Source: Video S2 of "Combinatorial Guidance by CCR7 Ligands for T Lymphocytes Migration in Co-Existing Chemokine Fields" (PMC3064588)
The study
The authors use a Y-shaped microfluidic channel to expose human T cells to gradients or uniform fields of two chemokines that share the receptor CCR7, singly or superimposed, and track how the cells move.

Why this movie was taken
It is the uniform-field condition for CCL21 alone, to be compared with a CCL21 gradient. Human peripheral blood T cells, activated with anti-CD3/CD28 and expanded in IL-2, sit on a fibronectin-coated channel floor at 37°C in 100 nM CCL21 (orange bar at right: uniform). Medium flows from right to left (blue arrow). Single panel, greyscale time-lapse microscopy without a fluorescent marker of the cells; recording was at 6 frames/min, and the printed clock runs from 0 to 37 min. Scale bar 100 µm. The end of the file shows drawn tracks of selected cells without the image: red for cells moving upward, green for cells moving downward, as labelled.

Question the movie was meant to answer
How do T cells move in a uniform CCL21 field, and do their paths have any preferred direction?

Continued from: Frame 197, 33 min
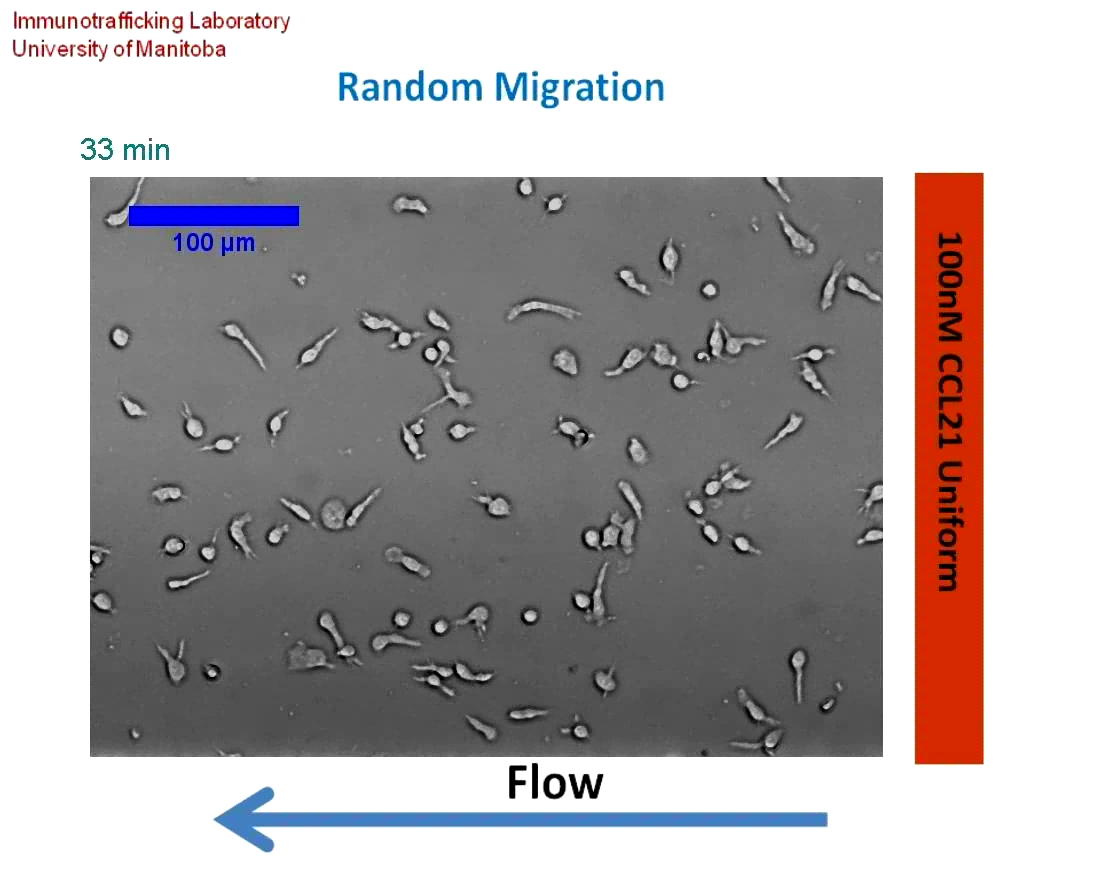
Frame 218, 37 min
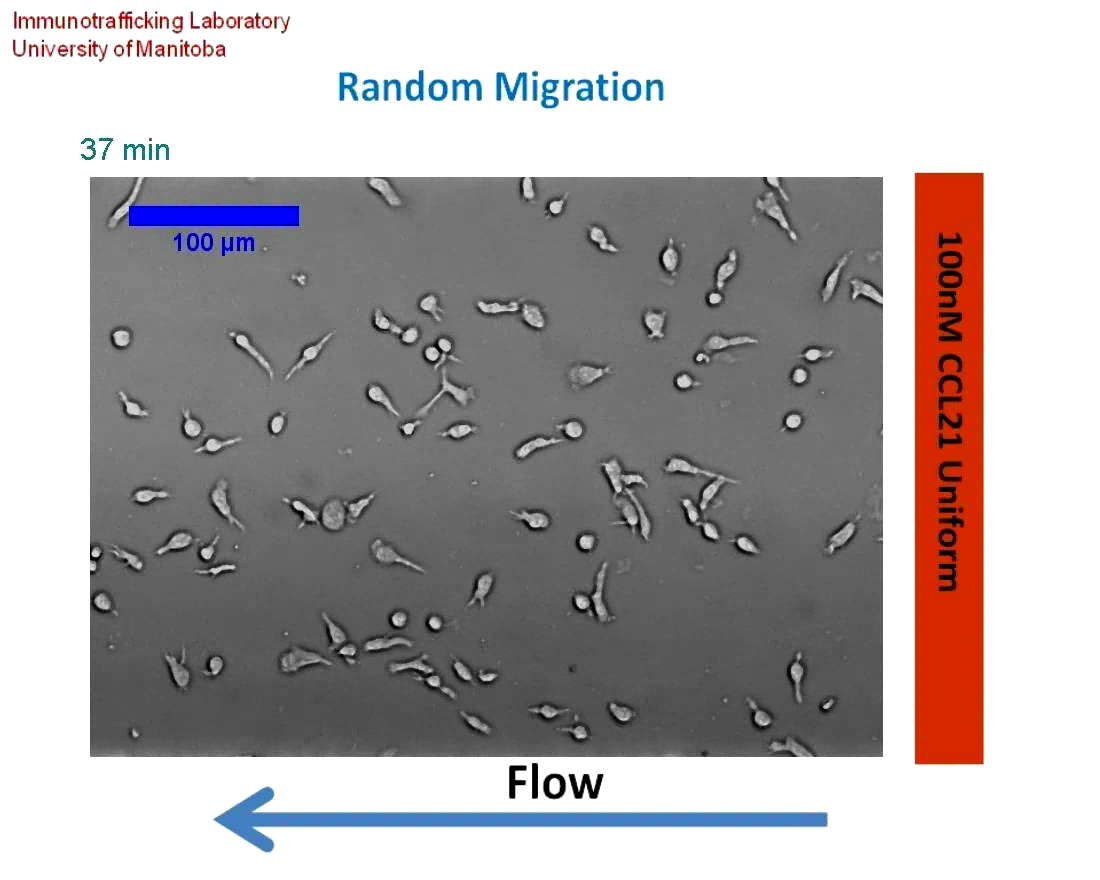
The T cells keep crawling and remodelling to the last image, and upstream and downstream headings are now about equally common. Two compact cells meet head-on near the centre, slide past each other side by side and move on, one ending about 45 µm obliquely upstream of where it began, the other about 35 µm downstream. Both sat in the same CCL21 and nearly the same shear, so heading is probably chosen inside each cell. Two more cover about 30 µm obliquely downstream, one reaching a long neighbour, while a cell with a trailing process gains over 20 µm against the flow, body first.

That long neighbour shows a rear lagging its front: its lamella advances steadily while its tail hardly moves for about a minute and a half, then retracts, shortening the cell. Rear adhesions probably yielded late to myosin II contraction.

Two polarized cells round up nearly in place upstream, and a tight pair resolves into a round cell and one that elongates and crawls off downstream. Motility is lower than at the start: over two-minute steps cells average about 2.6 µm/min, against 4.4 in the opening minutes. Maturing adhesion or adapting CCR7 signalling could slow them; neither is measured here.

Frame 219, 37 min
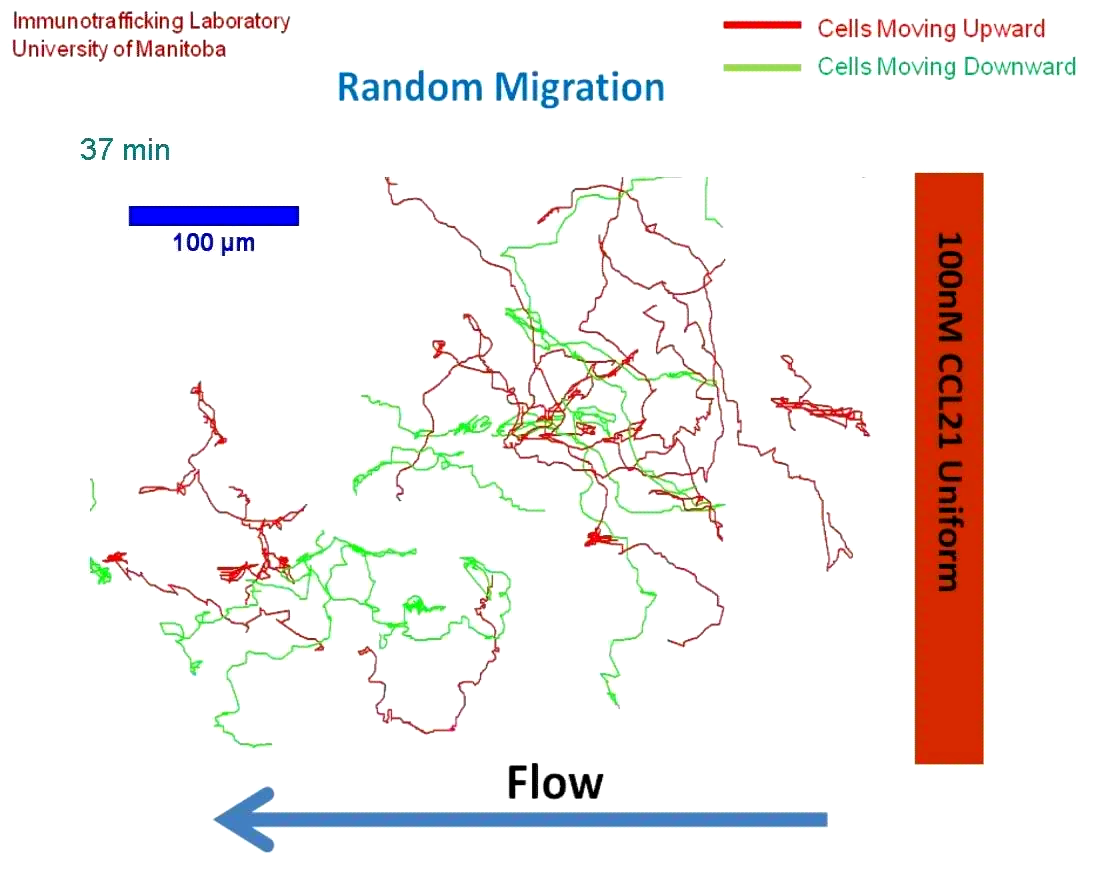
The T cells behave like persistent but unguided walkers under uniform CCL21. No new time passes here; the selected paths, now drawn together, combine fairly straight stretches of tens of micrometres with sharp turns, loops and tight knots. One cell ends more than 200 µm obliquely downstream of where it began, while others spend much of their recorded path within 10 to 50 µm. That pattern fits a Rac-driven front that lasts for minutes, then collapses or is replaced elsewhere, with knots marking pauses or repeated reversals, though tracking jitter on stationary cells could thicken them.

Paths classed as upward and downward are both plentiful and intermingle, so no strong bias across the channel is evident. The drawn paths cover selected cells and show no start points, so by themselves they say little about bias along the flow. Across all cells that could be followed in the recording, the mean drift is about 0.3 µm/min downstream and 0.1 µm/min across; the downstream part is barely distinguishable from zero and small beside the crawling itself, so shear biases the walk weakly at most. Without a chemokine-free control, none of this shows that CCL21 drives the motility.

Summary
CCR7 bound by CCL21 can signal through Gi to promote Rac-driven actin protrusion, while RhoA and myosin II contract the rear and integrins grip fibronectin. That is known from other work; no molecule is labelled here. At 0 min most T cells are already polarized, many with competing branches, so symmetry breaks without an imposed gradient. From 4 to 14 min some crawl at roughly 6–11 µm/min on diverging paths, while others stay anchored or remodel their arms. Pauses alternate with runs at 19 min, when about 55 µm runs go both upstream and downstream. Downstream runs are the more numerous at 9, 19 and 33 min, upstream runs at 24 and 28 min, and the two balance at 37 min. One cell runs upstream, rounds up by 28 min, then elongates and crawls on a new heading by 33 min. Fronts therefore form, persist for minutes and collapse, producing persistent but turning paths. Round cells come partly from such collapse and partly from the flow, which carries loose ones about 50 µm in seconds to a minute. Average speed over two-minute steps falls from about 4.4 to 2.6 µm/min.

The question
Mostly answered. In uniform CCL21, many T cells crawl in runs separated by pauses and turns, while others barely travel. Headings are mixed within every interval: at 37 min two neighbours even pass head-on and continue in opposite directions, and the final tracks include many intermingled paths in both labelled classes. Pooled over all cells that could be followed, drift across the channel is indistinguishable from zero and drift along the flow is about 0.3 µm/min downstream, so migration is close to random with at most a weak shear bias. In the companion CCL21-gradient movie, by contrast, every drawn path is classed as toward the CCL21 side. Without a CCL21-free control, the movie cannot show that CCL21 drives the motility; in other work uniform soluble CCL21 does trigger undirected migration of naive T cells (PMC10562802).

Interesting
1. An isolated cell near the upstream end of the channel reverses its polarity: between about 25 and 28 min its process shortens, the body settles about 20 µm further along in the direction of the old process, and a new process trails on the opposite side, where it stays to the end. The cell can be followed throughout, so the reversal is fairly certain; a front re-forming at the old rear is a guess. Imaging actin and myosin II reporters, with and without ROCK inhibition, would test it.

2. A flat cell stays spread from the first minutes to 37 min without travelling, often touching neighbours, and draws in its last processes between 28 and 33 min. Its immobility is fairly certain; strong integrin adhesion or a contaminating monocyte are guesses. CD3/CD14 staining and α4β1/α5β1 blockade would separate them.

3. Cells become simpler and slower together: outlines with three or more ends fall from about 45% to under 25%, without loss of image sharpness, as speed drops. The companion movie with CCL19 added to uniform CCL21 shows no comparable slowing. Polarity may consolidate, adhesion may mature, or CCR7 signalling may adapt. Confidence is moderate because cells enter and leave. Repeats with CCL21-free and CCR7-blocked controls, scoring shape and speed in the same tracked cells, would test this.

